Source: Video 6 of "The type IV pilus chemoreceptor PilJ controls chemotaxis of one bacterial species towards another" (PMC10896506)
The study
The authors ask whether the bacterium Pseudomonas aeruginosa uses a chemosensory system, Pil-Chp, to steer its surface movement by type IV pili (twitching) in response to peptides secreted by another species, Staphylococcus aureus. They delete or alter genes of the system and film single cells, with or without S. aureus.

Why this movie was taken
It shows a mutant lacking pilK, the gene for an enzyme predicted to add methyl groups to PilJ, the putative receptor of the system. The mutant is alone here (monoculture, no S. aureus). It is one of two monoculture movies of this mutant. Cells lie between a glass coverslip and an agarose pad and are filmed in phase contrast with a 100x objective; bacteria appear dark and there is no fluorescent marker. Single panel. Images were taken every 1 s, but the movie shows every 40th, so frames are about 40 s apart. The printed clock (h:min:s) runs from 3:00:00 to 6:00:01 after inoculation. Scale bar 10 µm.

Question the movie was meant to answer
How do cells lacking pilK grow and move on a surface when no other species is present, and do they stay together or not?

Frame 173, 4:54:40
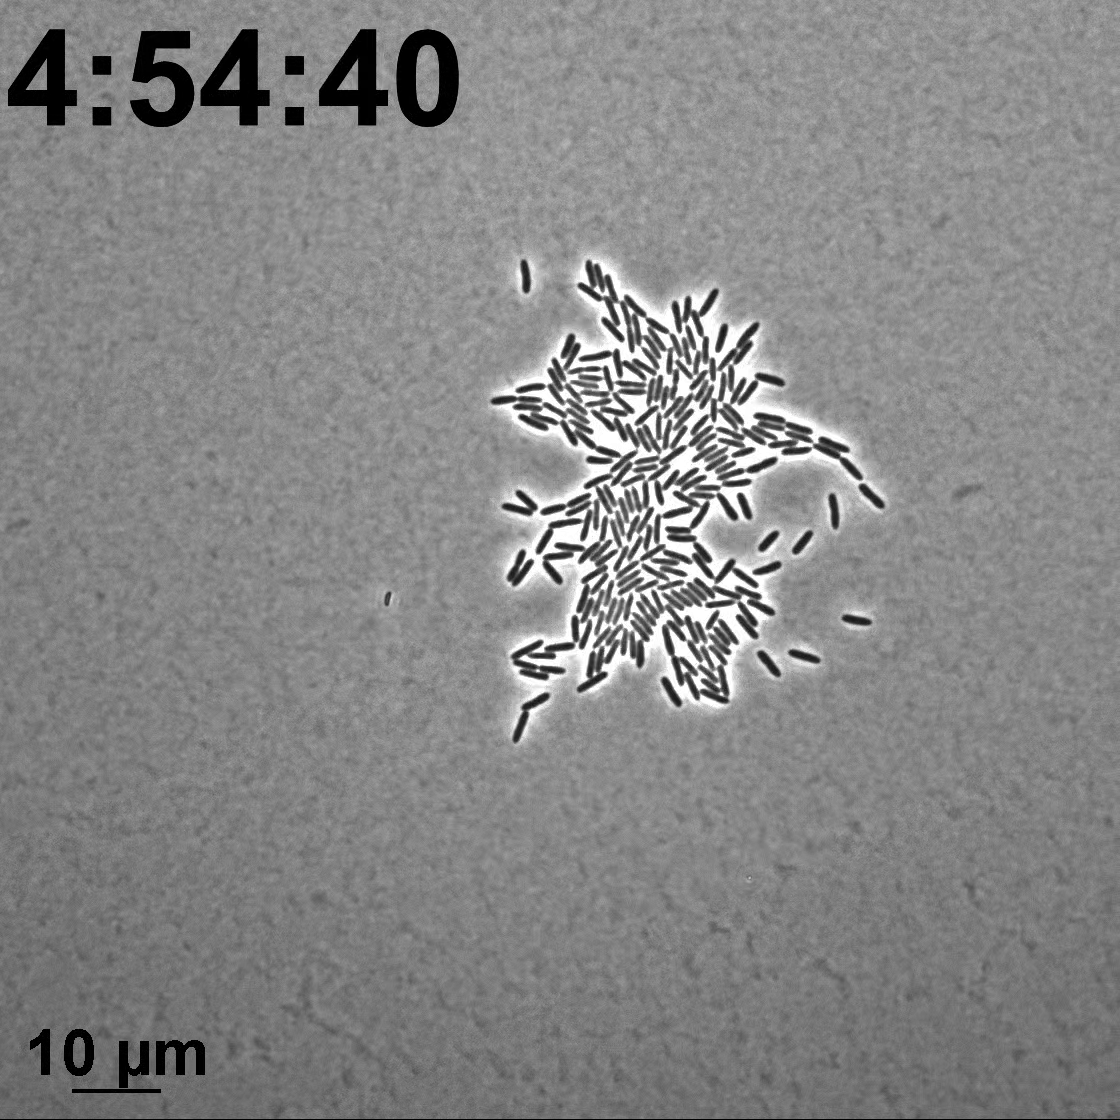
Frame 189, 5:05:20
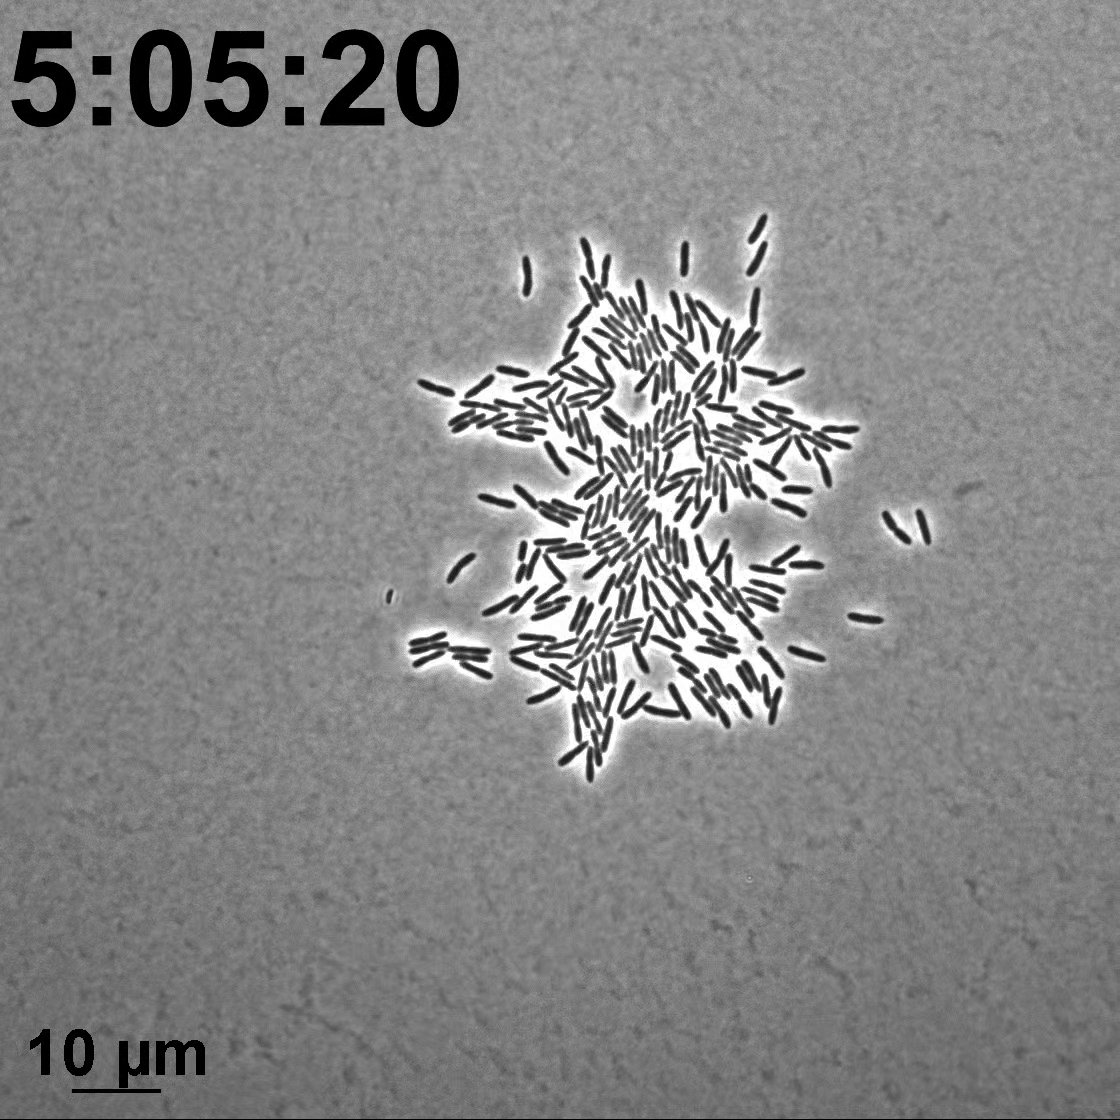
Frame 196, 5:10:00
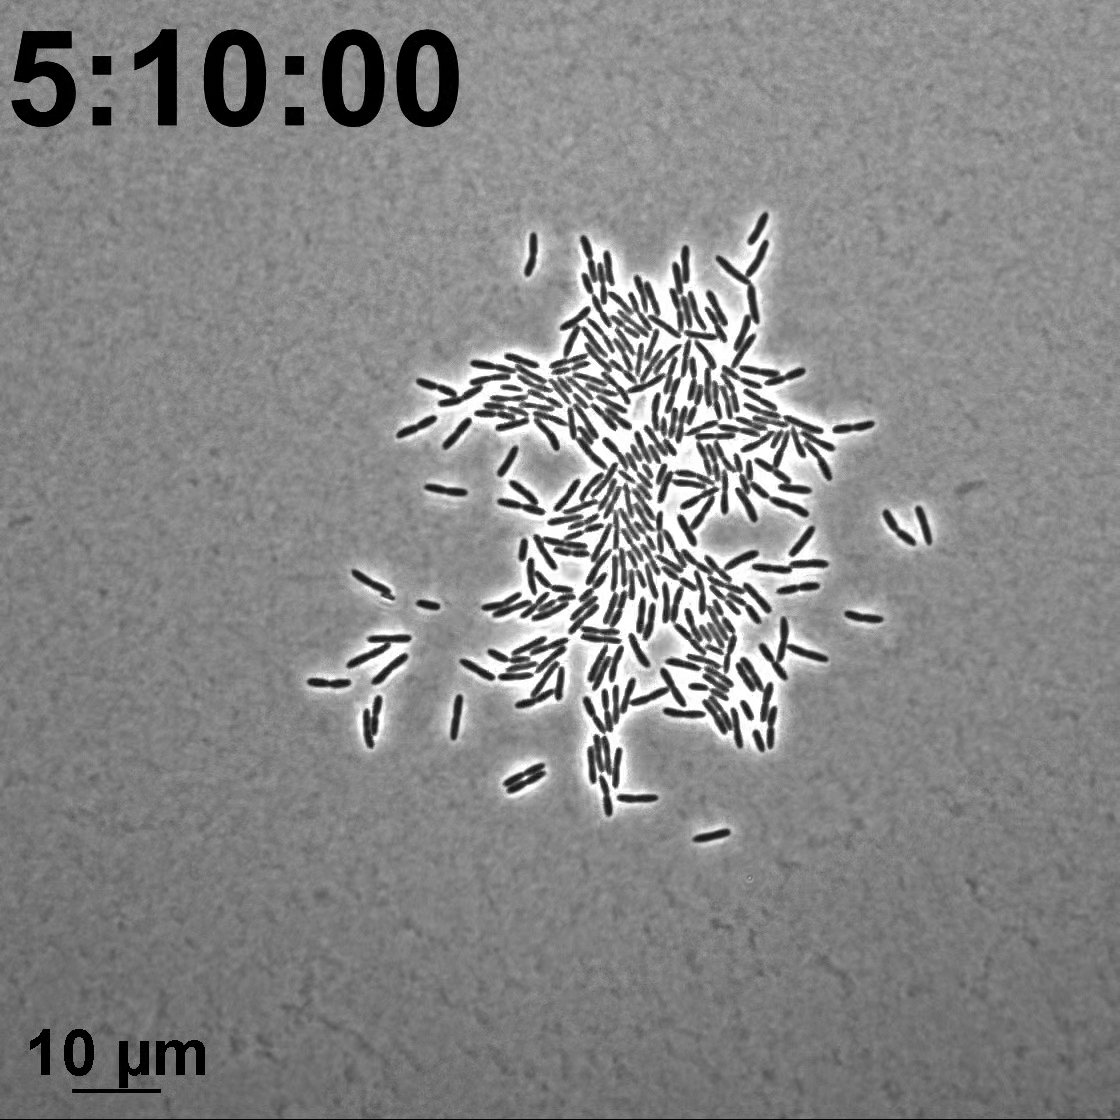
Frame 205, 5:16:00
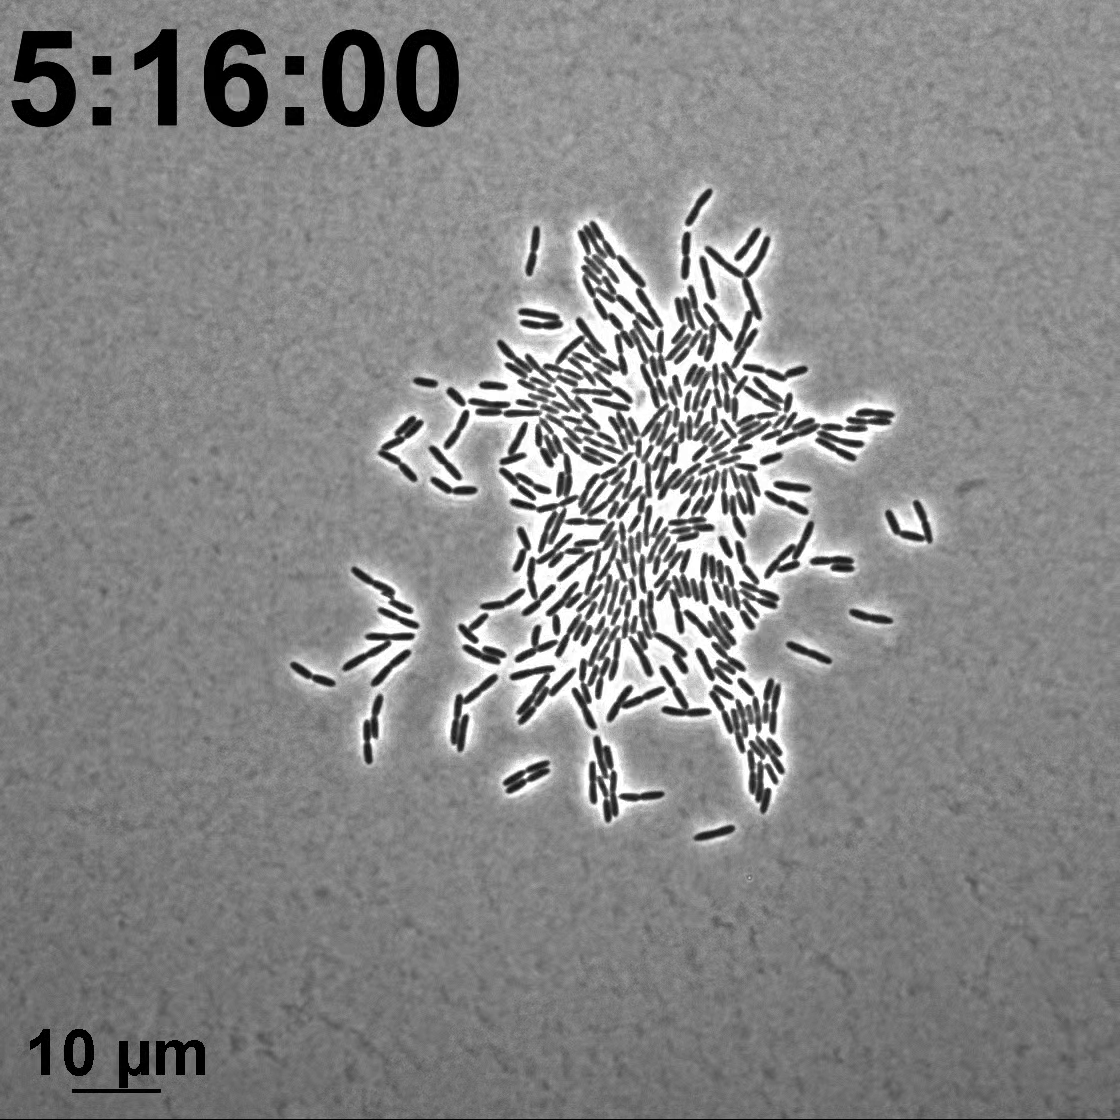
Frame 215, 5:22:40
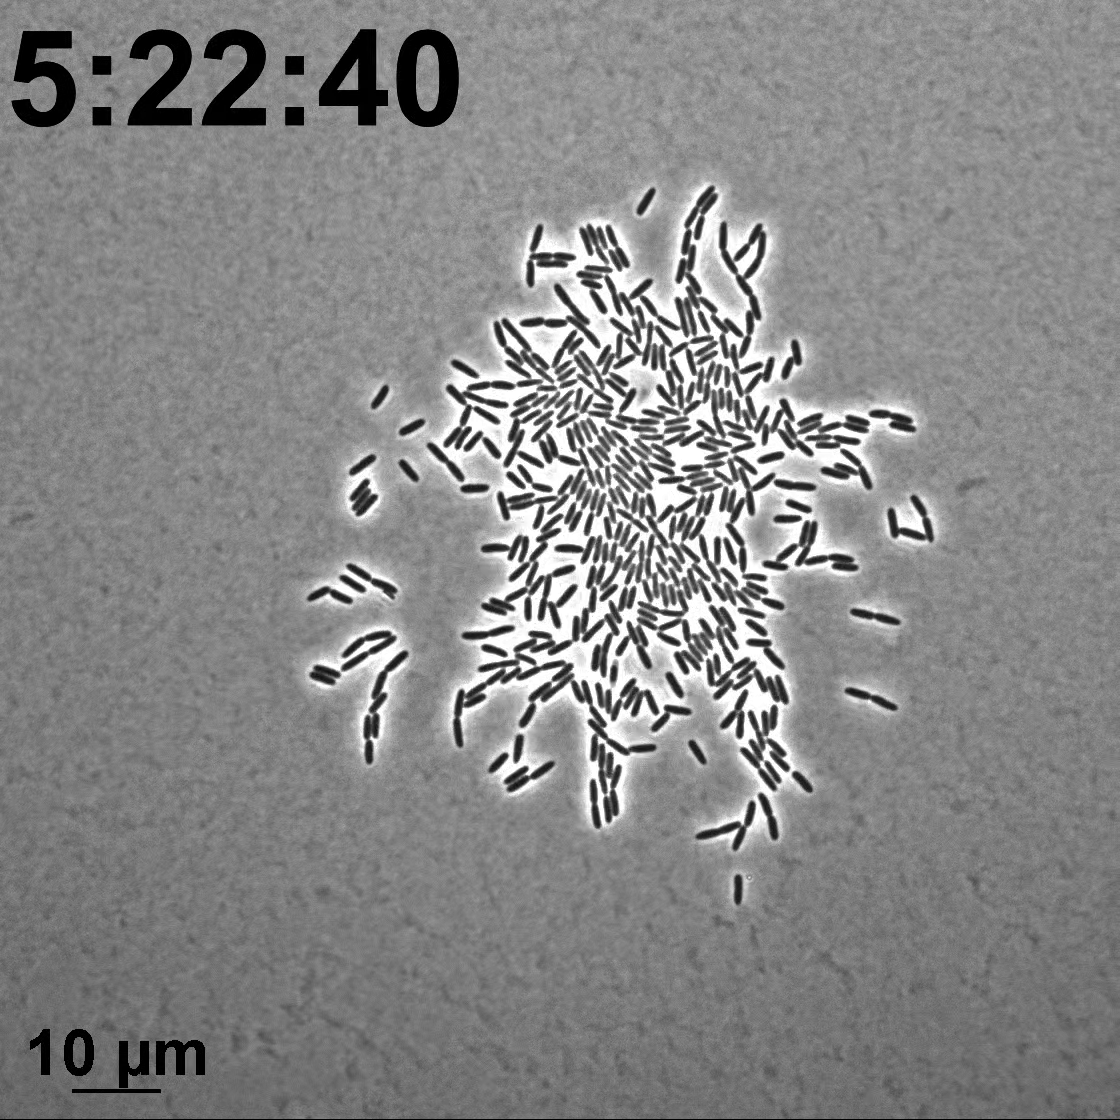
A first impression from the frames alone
Mutant cells scatter singly without S. aureus here, while a second colony of the same mutant reportedly stays compact. Seen: from about 4:43 rods detach on several sides, and by 6:00 a wide fringe of singles and small groups surrounds the core, with no interspecies signal present. The notes say the other pilK colony stays one raft to 6:00; that is not visible here. Known: in chemotaxis systems, receptor methylation resets sensitivity. Inference: an undermethylated PilJ may fail to hold one stable baseline, so a colony could fall into a clustered or an exploratory state depending on founder history. Pad variation or a suppressor mutation are simpler alternatives.

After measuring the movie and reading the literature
Mutant colonies scatter or clump, already published
One of two filmed colonies of Pseudomonas lacking the pilK gene sheds single cells on all sides while the other stays in one sheet, a split the authors already report and link to differences between culture dishes rather than between founder cells.

What this rests on comes first: two pilK monoculture movies, one that scatters and one that does not, and one wild-type monoculture. The cause cannot be tested in them; no methylation, kinase activity or pad property is measured.

The scatter is real. In S6 a small pack separates at about 4:07; two cells then sit apart on the right and are back at the rim by frame 146, before the lasting wave. From about frame 157 shedding continues on all sides, to 31 detached objects at 6:00, about half of them single-cell size. Most cells stay: only 6% of the area is outside the core. S5 never has a detached object in any sampled frame, at all nine segmentation settings for the matched frames. The two colonies start at nearly the same size and grow at nearly the same rate, so growth does not explain the contrast. S5 is not motionless: by the end its frame-to-frame correlation is as low as that of S6 (0.69 and 0.71).

Scattering without S. aureus is not special to the mutant. The wild-type colony also sheds single cells. Near 1000 µm² S6 is ahead, 6-15 detached objects against 1-4; by 2500-2950 µm² the ranges overlap, 19-34 against 14-26. This fits the paper's statement that motile pilK cells leave earlier than wild type, but one movie each is not a statistic.

The source paper already contains the finding. It reports that half of pilK microcolonies are hypermotile and half are not, cites these movies, raises the reader's founder-history idea, and tests it: colonies in a dish behave alike and dishes differ. S5 Fig agrees: by eye, scattered singles in 4 of 4 panels of dish 4 and 0 of 12 elsewhere. Two of those four panels look like the same colony; even so, the clustering by dish would arise by chance about 3% of the time (my arithmetic). Only one dish scattered, and each dish held a separate culture, so pad environment and a culture-level cause, including a variant in the inoculum, are not separated.

Thus the observation holds. The reader's instability idea resembles the authors' view, founder history is disfavoured, and pad or dish variation, offered as a simpler alternative, is favoured. Undermethylated PilJ as the reason remains inference. Fig 2, S2 Fig and S3 Fig characterise tracked cells and do not separate the two outcomes.

Left over is whether the outcomes form a graded range, as the S5 Fig legend suggests. Interest is low.

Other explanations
1. Founder-cell history (the reader's inference). Needed test: mixed outcomes within a dish. The paper ran it and it came out against: text and S5 Fig. Some within-dish variation in branching remains. About 8%.
2. Suppressor or variant in the inoculum. Needed test: sequencing or regrowing; cannot be run and not found in the passages read. Each dish had its own culture, so a variant dominating one culture would look dish-wide. Not excluded; about 10%, part of the culture-level cause above.
3. Scatter is ordinary late behaviour, not mutant-specific. Supported for S6: 1 of 1 wild-type monoculture also scatters, 14-26 against 19-34 detached objects at 2500-2950 µm². Against: near 1000 µm² S6 is ahead (6-15 against 1-4), and it does not explain S5 (0).
4. Growth difference, focus, duplicated frames or segmentation: not supported.

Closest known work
PMC10896506 (source, opened): same mutant, same movies, same two outcomes, founder hypothesis already tested. Nothing substantive is left as new; what I add is counts showing equal growth of S5 and S6 and the area-matched wild-type comparison.
PMC6910820 (opened passages): wild type stays in rafts and leaves as single cells near S. aureus; searched for pilK, no pilK passage returned.
PMC12632253 (opened passages): review stating PilK and ChpB are needed for PilJ methylation in vivo and for directional motility; the search for 'bimodal' returned nothing.
PMC10519157 (searched for pilK and chpB, no match).
PMC6615863 (search opening only, not opened): Wsp surface sensing gives two subpopulations, a different system.

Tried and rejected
Fixed-threshold segmentation broke up compact colonies and gave false detached counts for S5 and wild type; replaced by a local mask checked by overlay and over 9 settings. Scatter as unique to the mutant: rejected by S1. Growth and duplicated frames as causes: rejected. S5 as motionless: not supported, its frame correlation falls to 0.69. Searches for other pilK heterogeneity papers found only the source.

